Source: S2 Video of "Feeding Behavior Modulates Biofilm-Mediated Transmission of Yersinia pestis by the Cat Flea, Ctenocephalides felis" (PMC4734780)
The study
The authors infect cat fleas (Ctenocephalides felis) with Y. pestis, keep them on different feeding schedules, and follow infection and transmission. They also compare the foregut of uninfected and blocked cat fleas with that of the rat flea Xenopsylla cheopis. The proventriculus is a valve in the foregut, between esophagus and midgut; when closed, it prevents ingested blood from flowing back into the esophagus.

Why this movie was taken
It accompanies a video of dissected digestive tracts and gives a view of the gut inside an intact animal. It shows one live, undissected, recently fed female X. cheopis, seen from outside through the body wall. No infection is mentioned for this flea. Single panel, colour camera, no fluorescent marker described; elsewhere the paper describes freshly ingested blood as red. The white circle, added by the authors, marks the proventriculus. Real time, 15 s, 397 frames; no clock or scale bar is visible in the frames supplied, and magnification is not given.

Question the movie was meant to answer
What, if anything, do the proventriculus and the rest of the visible gut do in an intact flea shortly after a blood meal, and with what timing?

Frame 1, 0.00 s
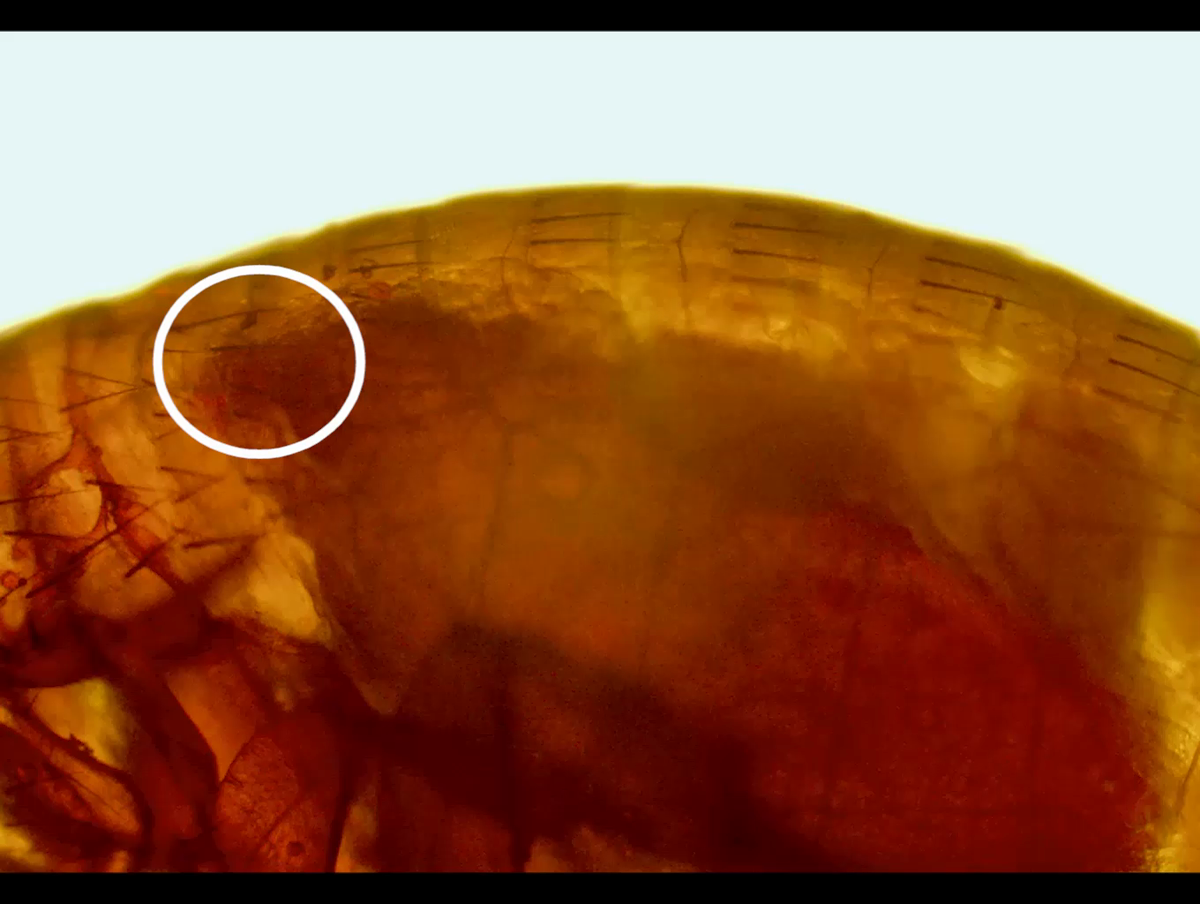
This is the foregut valve and midgut of a living, recently fed female rat flea, seen through her translucent cuticle. The thorax and leg bases lie at one end, and the bristled abdominal plates arch over the distended abdomen. In feeding fleas, pumps in the head drive blood down the esophagus and through the proventriculus, a muscular valve lined with cuticular spines, into the stretchable midgut, where it is digested. Closing the valve keeps the meal from running back. Work on dissected fleas has described rhythmic contractions of the proventriculus and midgut, which may mix the meal and help the spines break up blood cells. In plague-infected fleas, bacterial growth can foul this valve, so its normal action matters for transmission; no infection is mentioned here. The movie asks whether valve and gut move in the intact animal, and with what rhythm.

At the start, the midgut holds a meal: a large, blood-coloured mass fills the lower abdomen. The paler, cloudy region above it could be more midgut, or ovary and fat body overlying it. Inside the circle, a dense area with a small blood-tinted patch at its thoracic edge suggests blood at or near the valve. One still frame cannot show whether the valve is open, closed or contracting.

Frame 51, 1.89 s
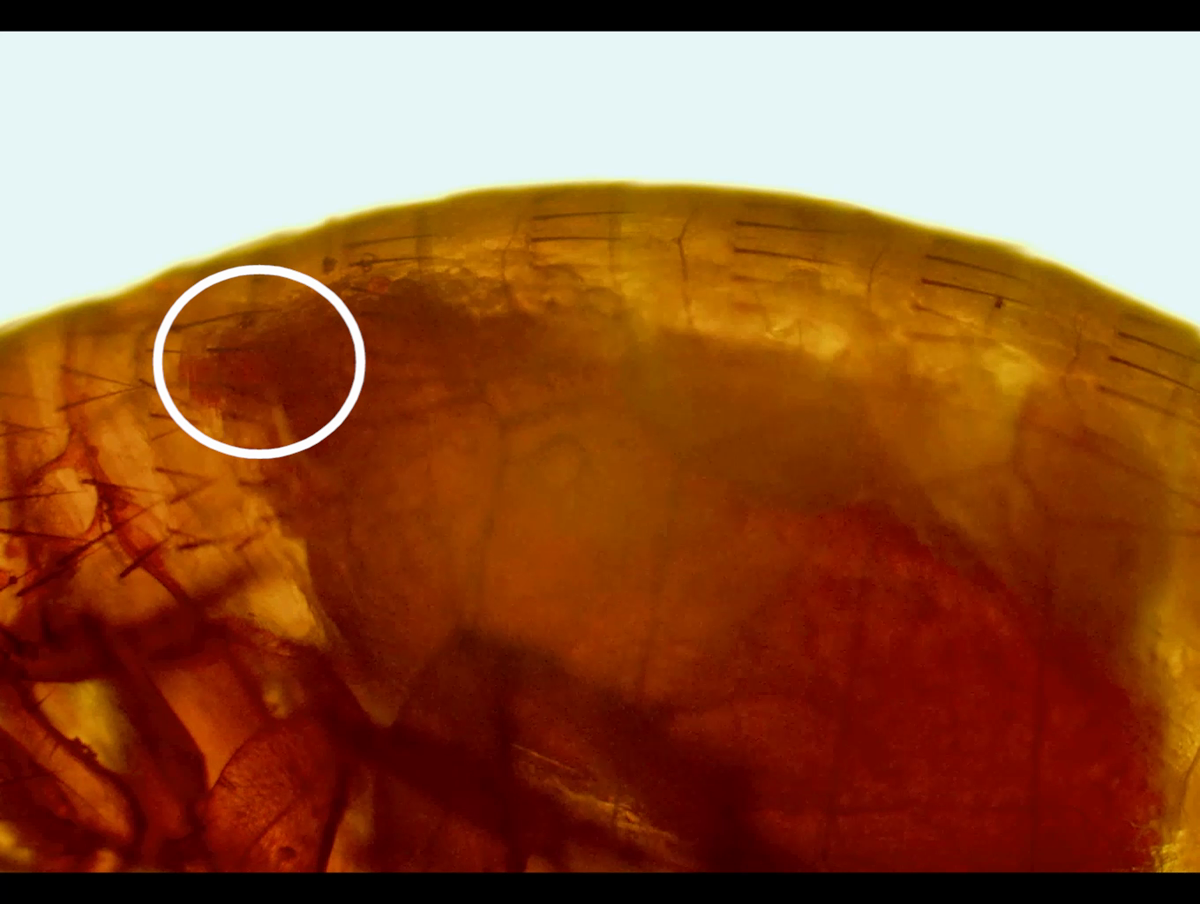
The proventriculus is already beating fast and regularly while the midgut starts a much slower squeeze. Inside the circle, the thoracic side clears near 0.27, 0.68, 1.06, 1.44 and 1.80 s and refills with blood in between, so one beat lasts about 0.38 s. Each beat has the same order: the blood's thoracic edge draws back toward the abdomen, a small blood-tinted patch appears on the pale thoracic side, then the patch spreads and merges with the blood behind it. This supports the earlier suggestion of blood at the valve. The valve muscle probably contracts and relaxes with each beat; whether any blood passes into the esophagus cannot be seen.

The midgut wall contracts as a travelling squeeze. Its rear end draws in from about 1.1 s, light breaks through at the meal's upper edge from about 1.4 to 1.75 s, and by 1.89 s a paler streak opens on the lower side nearer the thorax. Each gap closes within about 0.3 s while the next opens farther forward, which would churn the meal. The legs and body barely shift, so they do not explain these gaps, and the beat keeps its pace as the squeeze begins.

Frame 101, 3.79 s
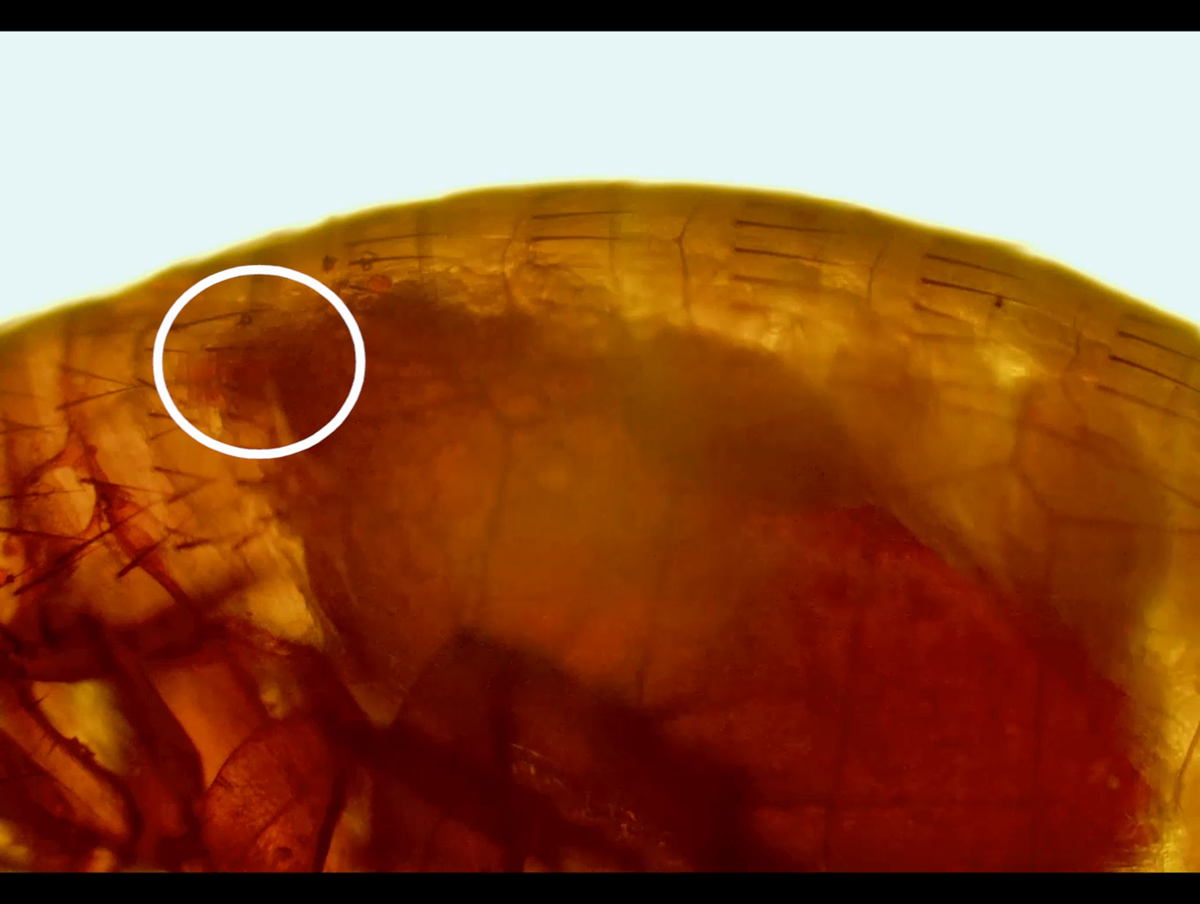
The proventriculus keeps its beat as the midgut squeeze arrives beside it and after that squeeze has gone. The thoracic side of the valve refills near 1.97, 2.35, 2.73, 3.11 and 3.48 s and clears between these times, so the cycle stays at about 0.38 s. Such steadiness with and without a midgut squeeze makes the valve's own muscle the likely driver. Whether any blood passes into the esophagus cannot be seen.

The midgut squeeze meanwhile finishes its run toward the thorax. The light on the lower side moves forward to beside the coxae by about 2.4 s, while a notch opens on the dorsal edge near the valve at 2.2-2.3 s, and both have closed by about 2.6 s. The wave has therefore covered the visible gut in about 1.3 s, and the paired notches suggest a ring of circular muscle contracting in sequence. The midgut then rests, apart from a slow, slight narrowing at its rear end.

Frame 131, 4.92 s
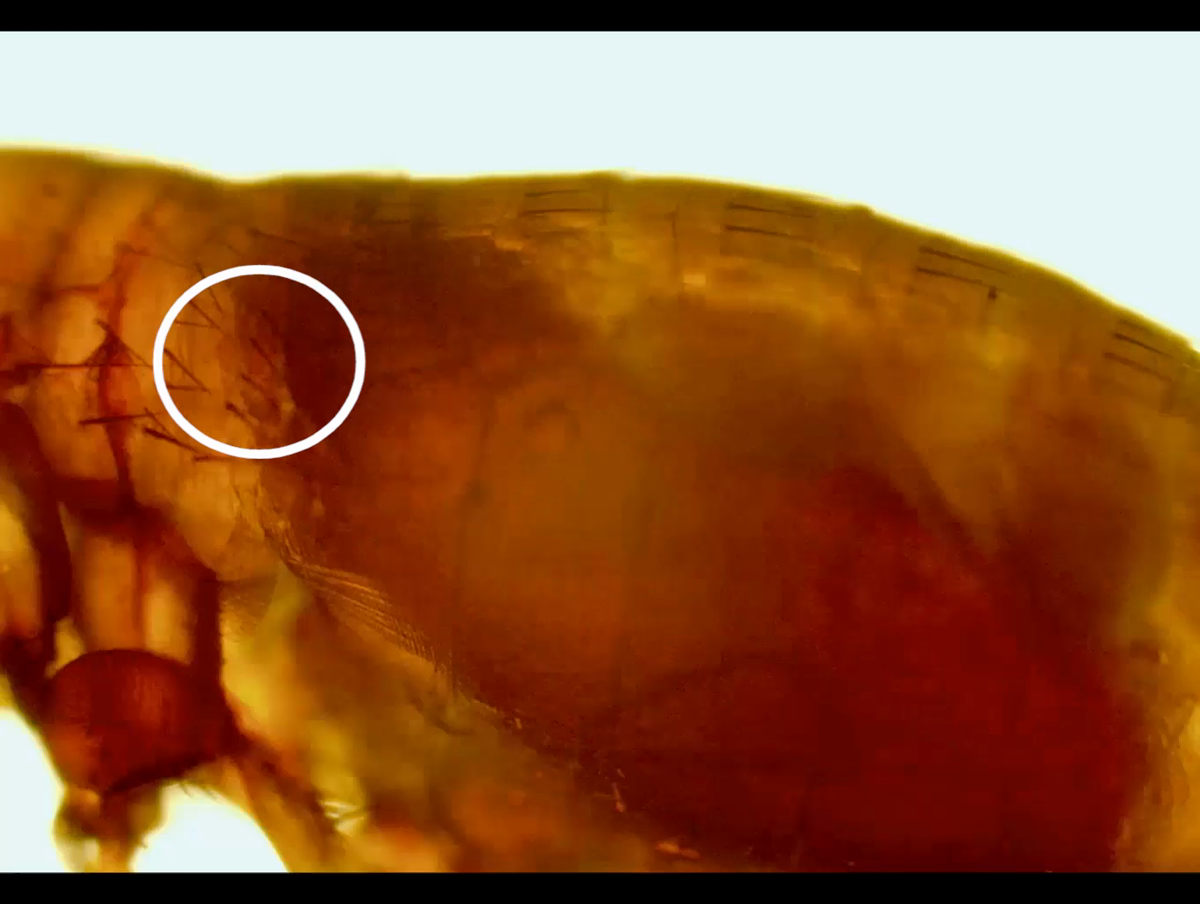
The proventriculus keeps beating at about 0.38 s per cycle while a second midgut squeeze runs toward it. Inside the circle, blood refills the thoracic side near 3.86, 4.24 and 4.58 s and clears near 4.05, 4.4 and 4.8 s. Fine striations show when the blood clears, possibly the valve's spines or muscle folds. Such beating would fit the valve repeatedly closing on a little blood, though its lumen is not resolved.

The midgut runs a slower rhythm. Light opens at the rear end of the meal by about 3.9 s, moves forward along its dorsal edge through 4.2-4.5 s, then appears along the lower edge and fainter on the dorsal edge nearer the valve by 4.85 s, again as a forward-travelling squeeze. The previous wave began near 1.1 s, giving about 2.75 s between them, with some seven valve beats per wave.

Between 4.89 and 4.92 s the flea's thorax jumps to a strongly arched pose, with her back raised and the legs rearranged, in a single frame step and without motion blur. The blood patch on the thoracic side of the valve nearly vanishes in the same step. A very fast jerk is possible, but an edit in the film is at least as likely, so the circle no longer frames the same tissue and timing across this point is uncertain.

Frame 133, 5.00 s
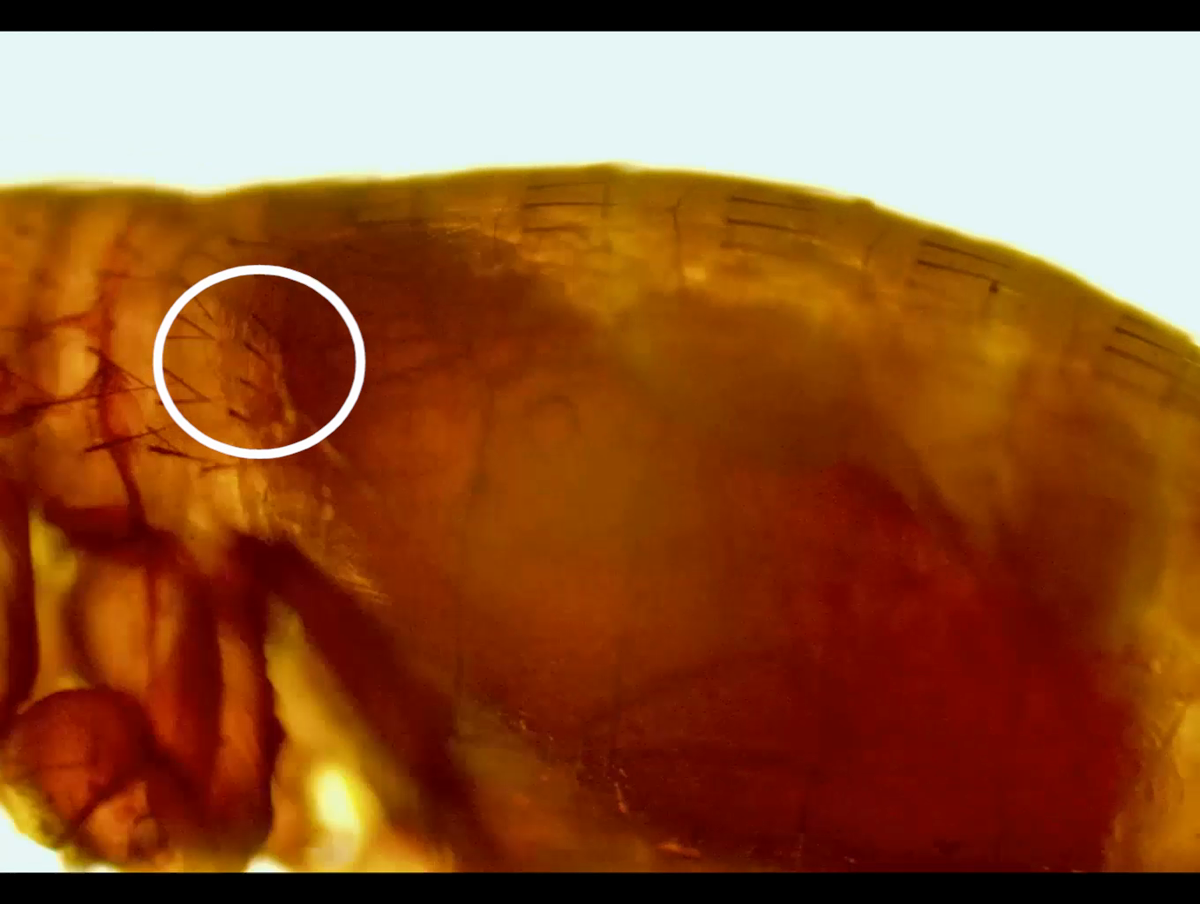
The flea lowers her thorax from the arched pose seen at 4.92 s, using body-wall and leg muscles, while the gut shows no resolvable change. Over 0.08 s the front of her back drops toward her underside and a hind leg swings back across the lower front edge of the abdomen, while the rear abdominal plates and their bristles barely move. The thorax is therefore moving back toward its earlier posture, probably as she struggles against being held. The smooth movement from here on does not explain the sudden step into the arched pose, so the edit I allowed for stays possible.

The midgut meal keeps its outline through this movement, so no new squeeze is visible. Near the valve, blood-dark material stays on the abdominal side and the thoracic side remains pale, but this interval is only about a fifth of the 0.38 s beat and the tissue is sliding beneath the fixed circle. It cannot show whether the proventriculus has paused or is between beats.

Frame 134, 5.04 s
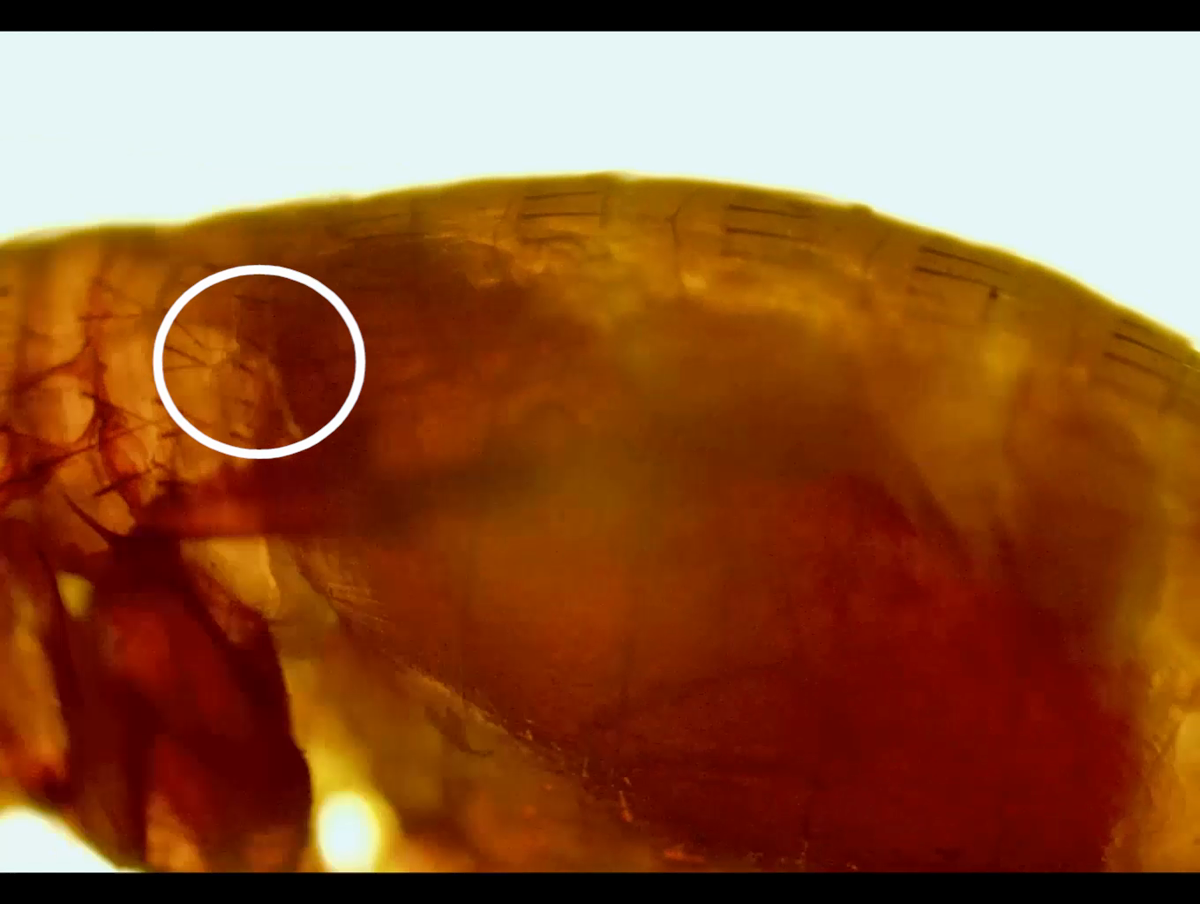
The flea makes a fast leg stroke, driven by thoracic and leg muscle rather than gut muscle. Within 0.04 s, a leg segment that slanted down along the lower front of the abdomen is replaced by one lying nearly straight back across her flank. Its far end is motion-blurred, so it is probably the same hind leg swinging upward. The thorax sinks further toward her underside, lowering the front of the back toward the posture it had before 4.9 s, while the rear abdominal plates stay almost still. Other work describes fleas raising the hind femur before a jump, but this could equally be a kick against restraint.

The midgut meal keeps essentially the same outline, so the movement does not visibly set off a squeeze. The new dark band just below the valve is the leg crossing the light path, not blood. Inside the circle the thoracic side remains pale, but the moving tissue and short interval still prevent any reading of the proventricular beat.

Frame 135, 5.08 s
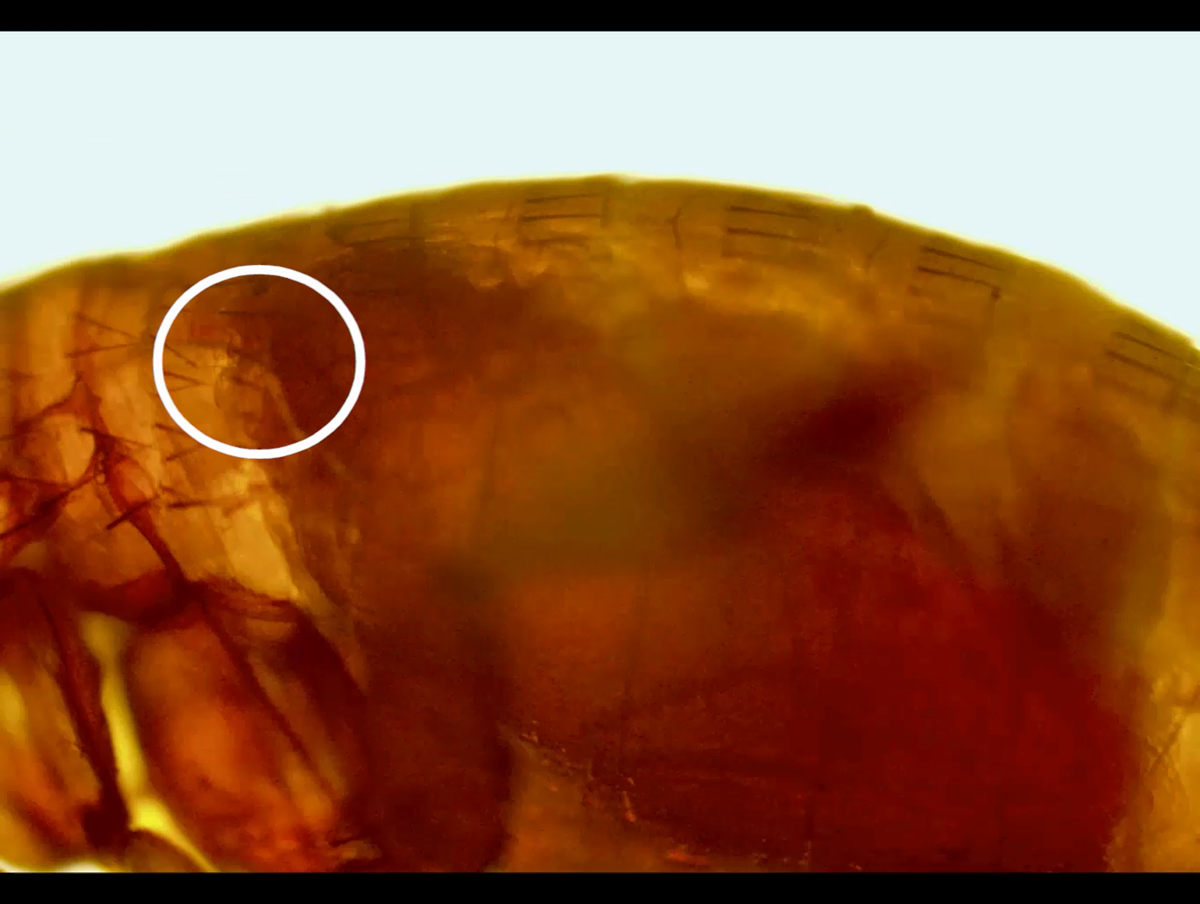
The flea's struggle continues, with the thorax settling further and a leg changing position. The front of the back drops again, now more than halfway back to its height before 4.9 s, and the leg base shifts down and toward the abdomen, while the rear abdominal plates hold still. The leg band that lay just below the valve is gone. A broad, dark segment, probably a femur, now hangs across the lower front of the abdomen, uncovering the more translucent coxa beside it. This fits thoracic muscles swinging the leg back down, probably as part of a kick, though which leg it is cannot be followed with certainty.

The dark, blurred streak that appears over the upper rear flank is probably an out-of-focus distal leg segment rather than moving blood, because the midgut meal beneath keeps its outline. Near the valve, the dark material remains on the abdominal side and the thoracic side is largely pale apart from a small blood-tinted patch, but the shifting tissue still hides any proventricular beat.

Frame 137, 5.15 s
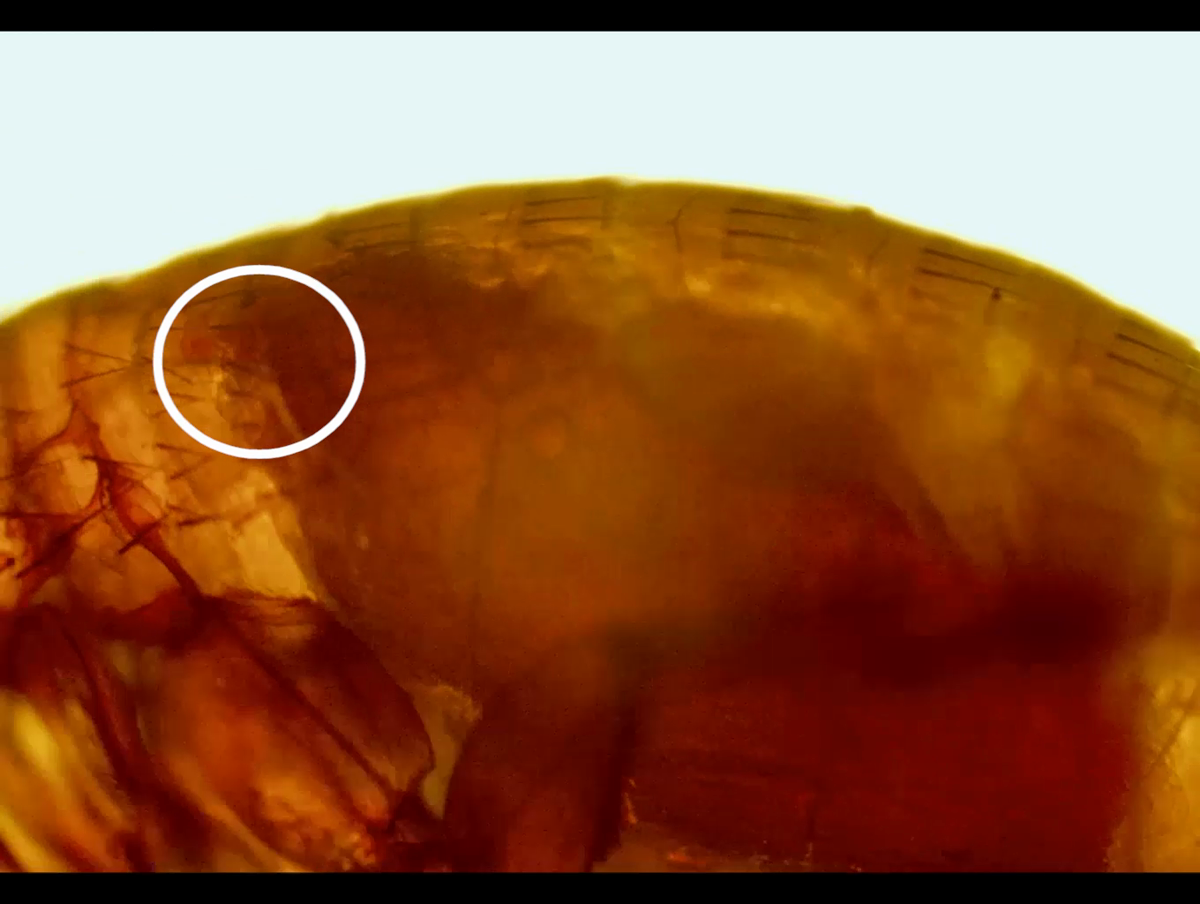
The flea is sweeping a leg backward and down along her flank, driven by thoracic muscle. In 0.07 s the coxa at the rear of the thorax rotates toward the abdomen, its joint with the next segment comes into view, and the broad, probable femur shifts rearward. The thorax tips a little further too, but the coxa turns more than the thoracic plates above it, so the leg's own muscles are probably working. The bright gap between neighbouring coxae nearly closes, so another leg may be moving as well.

The blurred streak has dropped from the upper flank onto the blood mass, strengthening the case that it is the distal leg. Where it has left, the midgut meal's upper edge reappears unchanged, so no squeeze is visible.

Inside the circle, a small blood-tinted patch on the thoracic side is slightly clearer while dark material remains abdominally. This could be part of a proventricular beat, but tissue sliding beneath the circle could produce the same change.

